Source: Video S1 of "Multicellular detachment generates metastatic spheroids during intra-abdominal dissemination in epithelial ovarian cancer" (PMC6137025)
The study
The authors ask where the multicellular spheroids found in the abdominal fluid (ascites) of ovarian cancer patients come from. They combine live imaging of free-floating 3D cultures with tumours of labelled cells in mice.

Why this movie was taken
It is part of the basic description of how cells behave at the surface of an organoid. The cells are human OV90, an epithelial ovarian cancer line originally isolated from malignant ascites. They were grown as hanging drops for 24 h to form organoids, then moved to non-adhesive (polyhema-coated) chambers in growth medium with 20% methocel, without embedding in extracellular matrix. This is a single grey-scale transmitted-light (DIC) view with no fluorescent marker; no drug treatment is mentioned. Imaging used a 20x objective at 37 °C and 5% CO2. The methods give one image every 10 min for 15–22 h. The file has 35 frames, so it is probably an excerpt; its exact time span is not stated. No clock or scale bar is visible in the frames checked.

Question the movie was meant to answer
Do cells leave the organoid over time, and if so, how and in what form?

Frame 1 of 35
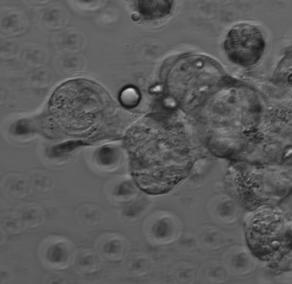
This is the edge of a free-floating OV90 ovarian carcinoma organoid, where cells have no matrix or adhesive floor to grip. Cohesion therefore depends on cell–cell adhesion, probably cadherin junctions coupled to cortical actomyosin, although neither is labelled here. In such aggregates, cells stay together when adhesion outweighs the cortical tension that rounds each cell up. If junctions weaken, surface cells could bulge out and separate, singly or as linked groups. The movie tests whether that happens, and whether any detached unit could resemble an ascites spheroid.

At the start the organoid is loosely packed at its margin: several large, granular cells bulge outward with their free surfaces rounded, while their bases still merge with neighbours. The outermost cell, or possibly a small group of overlapping cells, sits well out from the mass but remains joined to it by a broad cytoplasmic bridge and a thin strand, and it extends a short, blunt process into the medium. This could be an early stage of release or simply a protruding arm; one frame gives no direction. Dark, rounded bodies already lie free nearby, perhaps dying or previously shed cells, so they cannot be counted as departures seen in this movie.

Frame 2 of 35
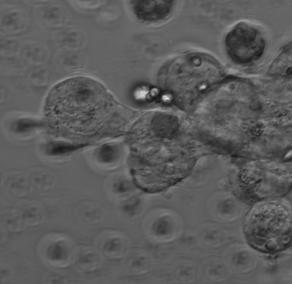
The marginal cells are remodelling their shape and contacts, but none has left the organoid. The outermost cell (or small group) has drawn the broad base of its process into a rounder body, leaving a dark tip almost in place on a narrow stalk. On the other side, its surface now runs in a smooth concave curve onto its neighbour, so the bridge persists. This probably reflects actomyosin tension rounding the free cortex while cell–cell adhesion holds the contact; it is not yet evidence that the junction is weakening.

Deeper along the margin, another cell has a more spherical, sharply defined outline. It could be rounding through loss of adhesion or for mitosis, or partly turning into focus. A smooth, dark disc now lies within or over the outermost cell's neighbour, possibly a vacuole. Small refractile bodies have gathered beside the margin, probably debris moving passively rather than cells being shed.

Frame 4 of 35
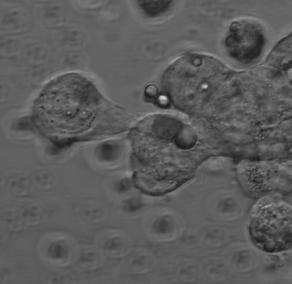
The outermost cell (or small group) is shifting away from its neighbour while still tethered, so the contact is being stretched rather than released. Its rounded body has moved outward by a fraction of a cell diameter, and the bridge has become longer and more tapered. The dark tips on its far side stay almost in place as the body closes on them, shortening their stalks. Contractility could be pulling the body toward its protrusions, but drift or rotation of the arm would look similar.

Deeper in, the opposite tendency appears: the dark cleft between the upper marginal cell and the mass fades, and their surfaces form one smooth contour. This suggests local compaction by spreading adhesion, unless a focus change hides the boundary.

The largest refractile body has moved onto the outermost cell's neighbour, where a smooth sphere now sits beside the persistent disc; adherence to the surface or engulfment are both possible. A nearby free cell now shows rounded, bleb-like bulges, perhaps a sign of dying.

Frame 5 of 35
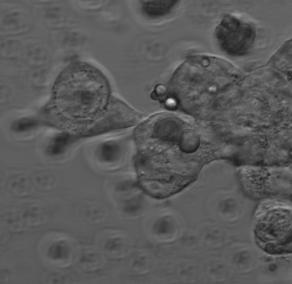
The outermost unit reverses course. Its rounded body swings back toward the organoid, while its two dark tips stay almost fixed and their stalks lengthen. The earlier outward shift was therefore not steady progress toward release. The tips may be held at another depth, leaving the body shuttling between them and the bridge, by contractility or passive rotation. The bridge stays continuous, so adhesion still holds.

This body now shows as a crisp, granule-ringed sphere above a broader sheet running from the tips to the bridge. It could be a rounded cell on a spread one, which would make this a linked group, or one cell with a domed centre; without labels I cannot decide.

The cleft beside the upper marginal cell has reopened as a notch with a dark boundary running inward, which weakens my compaction reading: that contact is labile, or focus changed. The disc and sphere broadly keep their place in the neighbouring cell as it shifts, suggesting they are held in or on it.

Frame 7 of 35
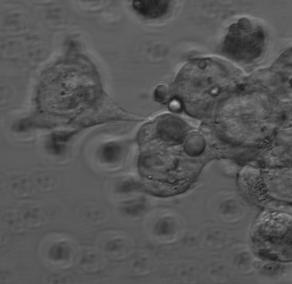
The outermost unit is again pulling away from its neighbour, and the link between them is now clearly thinning. Its body moves outward while the neighbour shifts slightly inward, and the broad triangular bridge collapses, mostly late in the interval, into a narrow taper ending in fine strands. A third blunt process, only hinted at before, projects from its far side and persists, while the two older tips hold position. Force generated between these processes and the tether, plus loss of contact area, could explain the thinning, although passive motion of the organoid could also stretch it. The cell junction has not visibly broken, and the earlier reversal means release is not assured.

Within the mass, a large rounded cell becomes distinct and the crevice beside the upper marginal cell sharpens, suggesting locally looser packing or a change in focus.

The dark free cell throws out large blebs, then largely retracts them. Such cycling implies a still-contractile cortex, so blebbing alone does not show it is dying.

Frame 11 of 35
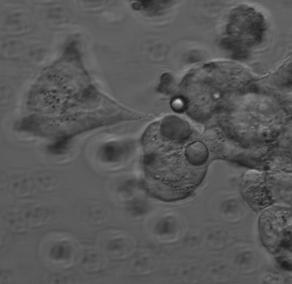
The outermost unit goes through a full cycle of rounding and re-spreading, still tethered to the organoid. Its body first rounds up above a thin sheet, then gathers that sheet into a compact ovoid held by a thread-like link, and finally flattens into a taut triangle stretched between its far tips and the tether. The straight to gently concave edges suggest actomyosin tension carried between holding points. The third process nearly vanishes while the body is rounded, then returns at almost the same spot. Probably a retraction fibre or weak attachment marks the place, perhaps to debris or an imperfectly non-adhesive surface. The change of shape argues against drift alone, and the merging of the whole unit into one outline modestly favours a single cell.

The link is now a narrow strand with no visible break, so release remains unproven. The neighbour rounds smoothly, carrying its disc and sphere with it; these move slightly apart, suggesting separate bodies. The nearby free cell blebs again, pushing out a broad lobe toward the upper marginal cell.

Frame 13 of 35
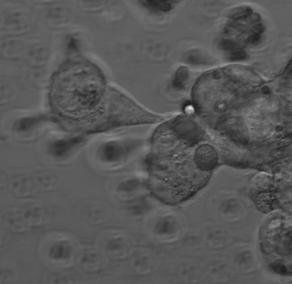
The outermost unit is pulled back toward the organoid as the margin itself retreats inward, so the tether still carries load and has not failed. The change is slight at first, then abrupt: the far edge withdraws, leaving the tips almost in place on thin stalks, while the body rounds up and the strand broadens into a wedge against its neighbour. Organoid motion or contraction could be pulling the unit, or its own cortex could be contracting as the far attachments yield. Since surrounding free bodies stay put, stage drift is unlikely.

The granular sphere again stands apart from this wedge, as it did earlier. This weakens my preference for a single cell, although one rounded cell body trailing a spread arm would look similar.

The neighbour shifts inward too and becomes more angular, with the disc and sphere moving with it, consistent with force passing between cells. The refractile bead moves into the cleft beside the upper marginal cell, probably carried by adhesion. Still no cell has left.

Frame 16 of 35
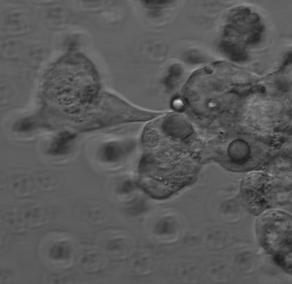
The organoid margin now moves back outward, and a body is relocated between its cells while the tether holds. The lower margin of the mass first swells from a nearly straight edge into a rounded lobe; then, abruptly, the smooth sphere, which had sat at the neighbour's inner border, appears about 1.3 of its own diameters away inside this lobe. The disc stays in the neighbour, so I was wrong to treat both as held by that cell. The sphere matches in diameter the free bead that moved in from the medium and onto the neighbour early in the movie, and this jump is no longer than the bead's steps then. It is therefore probably that body rather than a vacuole, although the joining steps fall between images. It may have rolled over the cells' surface, or been engulfed and passed on within an overlapping cell.

The neighbour and bead shift outward as the lobe fills, while free bodies stay put, so this is organoid movement. The outermost unit re-spreads toward its tips, and its granular sphere blends into the sheet, again modestly favouring one domed cell. Its wedge-shaped link remains unbroken; no cell has left.

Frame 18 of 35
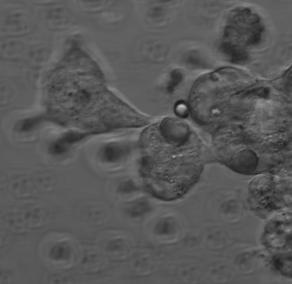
The organoid's weakest contact may now lie one cell further in, between the neighbour and the mass. The mass draws inward while the neighbour largely holds its place, rounding from an angular to a smooth ovoid outline. A pale, low-texture strip opens between it and the upper marginal cell, leaving a short, thin neck as its clearest link. Cortical tension is probably shrinking that contact as the mass pulls away. If the neck failed, the neighbour and outermost unit could leave together as a linked group, but earlier contacts reopened and closed, and nothing has detached.

The outermost unit keeps spreading into a straight-edged triangle with a broad wedge toward the neighbour. Its granular sphere is still outlined at first, then flattens into the sheet, which further favours one domed cell.

The sphere in the lobe moves inward with it and now lies against the lobe's free border, so this part of the mass now holds it, either engulfed or stuck to the surface. Its dark rim fades, probably through a focus change.

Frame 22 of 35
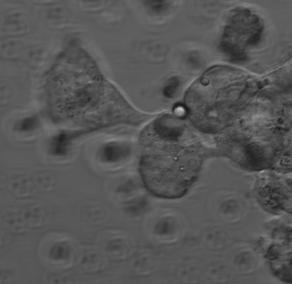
The contact I thought might fail holds, and the organoid's outer links are partly reinforced. The pale strip between the neighbour and the upper marginal cell widens at first, then narrows as that cell's lower border rounds and bulges toward the neighbour. The short neck to the mass stays continuous throughout. Cortical tension and adhesion are probably balancing here, so the opening did not progress to separation.

The outermost unit briefly gathers into a rounder body, then spreads again. Its tapered link becomes a broader bridge with a smooth concave edge running along the neighbour's top toward the bead, suggesting more shared contact under tension. On its far side, one dark tip now looks nearly or fully disconnected; its stalk may have yielded or thinned beyond detection, leaving a fragment rather than a departing cell.

The sphere in the lobe blurs into a dark patch as the neighbour's disc also loses its crisp outline, more likely through rotation or defocus than loss of either body. No cell has left.

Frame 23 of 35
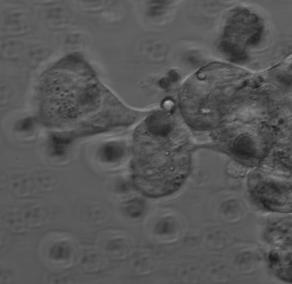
The whole chain is carried outward as the organoid margin moves out again, and the neighbour's neck to the mass thins. The neighbour narrows into a longer oval and shifts slightly further than the mass, so the neck becomes a slender strand bordered by a sharper pale gap beneath the upper marginal cell. Cortical tension is probably draining this contact, although rotation could also show it more edge-on. It remains continuous, and similar openings have closed before.

The outermost unit withdraws its upper corner, and its granular sphere is outlined again above the sheet, consistent with one cell rounding its centre while its bridge stays broad. Its body now reaches the far tip I called nearly disconnected, so that separation was not secure.

A pale, bleb-like bulge appears beneath the lobe, perhaps a surface protrusion coming into focus. The small free body near the bead becomes distinctly lobed, consistent with fragmentation or turning. No cell has left.

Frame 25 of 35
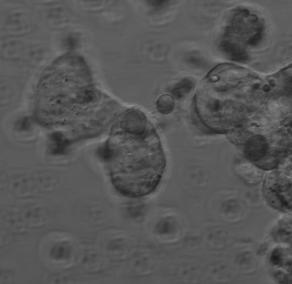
The organoid now appears to release a linked group: the neighbour and outermost unit separate together, because the contact that fails is the neighbour's neck to the mass rather than the link between them. The neck first lengthens into a taut, slender strand while the outermost unit extends its upper corner toward its third attachment point. By the next image the strand is gone and clear medium lies between the two sides. The neighbour has sprung outward by somewhat more than a third of its width and the mass has moved inward by roughly half that distance, while surrounding free bodies stay put, so this is probably recoil of a junction or membrane tether under tension. A thin thread out of focus cannot be excluded.

After the break, the outermost unit withdraws that corner, leaving a dark tip, and its bridge to the neighbour shortens, consistent with unloading. The disc leaves with the neighbour and the sphere stays in the lobe, supporting separate holders. The bead remains in the gap, so neither side held it firmly.

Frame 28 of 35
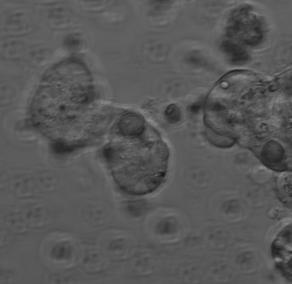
The detached pair stays a linked group, and its separation from the organoid now looks more secure. No strand reappears between the neighbour and the mass, and the gap widens slightly as the organoid margin retreats. The outermost unit rounds its upper corner but keeps a broad bridge to the neighbour, so that contact outlasts the one that failed. The neighbour also becomes broader and rounder, consistent with relaxation after losing its tether.

The upper marginal cell now shows a smooth, granule-poor bulge outside an arc that resembles its former border. This is probably a bleb, with membrane lifted off the cortex by internal pressure, although a blurred rim was already there, so rotation or an underlying cell coming into focus could contribute.

The bead and lobed fragment drift inward with this cell, weakening my claim that neither side held the bead; thin remnants may tether them. Lower down, a gap opens between marginal cells, but their connections beyond the view are unknown.

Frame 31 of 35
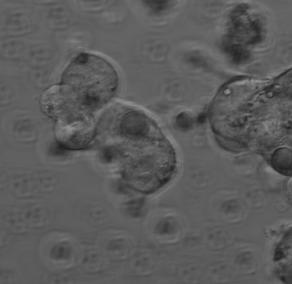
The detached group stays free of the organoid while its outer unit lets go of two of its three far holding points and reorganises into several rounded bodies. Two lobes separate first: the granular sphere narrows toward its upper attachment as a paler lobe rounds beside it, and the dark tip beyond that lobe fades and is lost. The upper body then gives up its own attachment abruptly and rounds fully, with a dark spot just inside the withdrawn corner that may be the retrieved tip; the sheet beneath withdraws and a third lobe appears near the remaining tip. Rising cortical tension probably drives this rounding, or loss of the anchors allows it. These distinct outlines weaken my one-cell preference: the unit may contain two or three cells, although division, large blebs or early fragmentation could look similar, and no chromosomes or nuclei are resolved.

The neighbour lengthens and keeps a broad contact with this cluster, so cohesion within the group persists. No strand to the organoid returns. The bead and fragment keep following the retreating upper marginal cell, supporting a fine tether or direct sticking. That cell's pale bulge persists as a flatter crescent; this is long for an ordinary bleb if images are 10 min apart, so an underlying lobe or cell is now more likely.

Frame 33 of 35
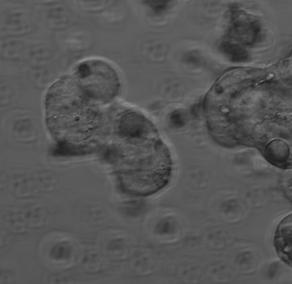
The detached group stays cohesive and becomes more compact, with no strand returning across the gap to the organoid. Within its outer unit, the lower lobe first enlarges and fills with granules; the small side lobe then merges with it into one smooth contour, while the upper body becomes smaller and rounder. My reading of up to three cells now looks too high: the two merged lobes were probably bulges of one cell, formed and reabsorbed as cortical tension shifted cytoplasm. The upper body may be a second cell, or a lobe that has passed some of its volume downward; rotation could also contribute. The boundary with the neighbour blurs, consistent with spreading adhesion or overlap.

In the organoid, the upper marginal cell and its pale crescent now share one outline as the inner arc fades. They could be one cell after all, or a focus change may hide the border. The margin moves slightly outward and the bead follows, further supporting a fine tether.

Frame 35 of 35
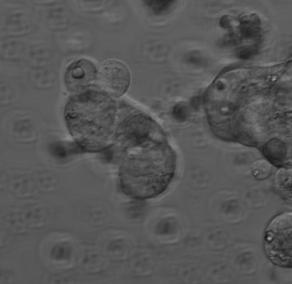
The detached group ends the movie still free of the organoid and cohesive, while its outer unit abruptly resolves into three rounded bodies. After little change, the upper body is replaced by two adjoining spheres of similar size, and the larger body below tightens into an ovoid, leaving its dark tip on a stalk. The paired, near-equal products could fit cytokinesis, but no chromosomes or furrow are seen and the spheres differ: one keeps the inclusion the upper body has carried since it rounded up, the other is pale. The upper body also shrank earlier as the lobe below grew, as if they exchanged volume, so large blebs or early fragmentation are at least as likely, especially as the lower body now shrinks too. The pair is seen in one image only.

A clear border now separates the lower body from the neighbour, so the earlier blurring was probably overlap rather than fusion of contours by spreading adhesion. The neighbour itself shows a crease and may contain two cells.

No strand links the group to the organoid. In this excerpt, release therefore occurs as a connected cluster, through failure of a thinned neck, although its viability and exact cell number are unresolved. A small granular sphere beneath the organoid's lobe comes back into focus where a similar pale body was seen around the time of release; if it is the same one, it has lasted too long for an ordinary bleb and may be a small cell or fragment.

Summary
At the margin of this OV90 organoid, cells cohere through contacts that stretch, narrow and recover, probably as cell–cell adhesion balances cortical actomyosin tension; neither is labelled. In frames 1–22, an outermost unit repeatedly rounded and re-spread between nearly fixed far tips and its link to a neighbour. That link thinned by frame 7 but later broadened. The weak point shifted inward to the neighbour's neck with the mass, clear by frame 18. The neck thinned again from frame 23 and was gone by frame 25, when the neighbour sprang outward by more than a third of its width and the mass moved inward, consistent with release of tension. Through frame 35 the pair stayed linked and unattached to the organoid. By frame 31 its outer unit had lost two of its three far tips and rounded into several bodies. The organoid margin ended further inward and locally smoother. If images are 10 min apart, release came about 4 h into a span of about 5.7 h; the excerpt's timing is not confirmed.

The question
Partly answered. Material does leave the organoid, and the one clear release is of a connected, probably multicellular cluster rather than a single cell. Frames 18–25 show how: the contact with the mass narrows to a strand and is lost, while the link within the group survives. Frames 28–35 show that the gap persists. An out-of-focus thread cannot be excluded, and the group may still be held by its remaining far tip, so "free-floating" is unproven. One event in one view gives no frequency, and the cluster's cell number, viability and ability to grow into a spheroid remain unknown. In other work, collectively shed clusters were collected from OV90 and related lines (PMC9977464), so the route is plausible beyond this event. Free bodies present at frame 1 cannot be counted as departures.

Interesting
First, the outer unit's dark tips barely move while its body shuttles: the lower one through frame 35, the outermost until it fades at about frames 28–31, and the upper one at the same spot from frame 6 to 30, apart from brief retractions. They may be attachments to debris, secreted matrix or imperfect coating, so traction could have helped detach the group. Two were lost only after release, as the unit rounded. Moderately confident; test with z-stacks, integrin blockade, or suspended organoids without a nearby floor.

Second, a free bead beside the organoid at frame 1 moves onto the neighbour by frame 4, where a smooth sphere of the same diameter then sits; between frames 15 and 16 this jumps to the organoid's lobe, and a similar sphere remains there at frame 35. It is probably one extracellular body that stuck to the cells or was engulfed, rather than a vacuole. The relocation is clear, its mechanism is not; mosaic membrane labels with lysosomal dye would help.

Third, after release the outer unit resolves into rounded bodies, including two small, unlike spheres seen only in frame 35. Earlier exchange of volume between its lobes makes blebs or dying fragments at least as likely as division, perhaps following loss of tension or anchorage. Low confidence; test with H2B and caspase-3/7 reporters, and by laser-cutting necks.

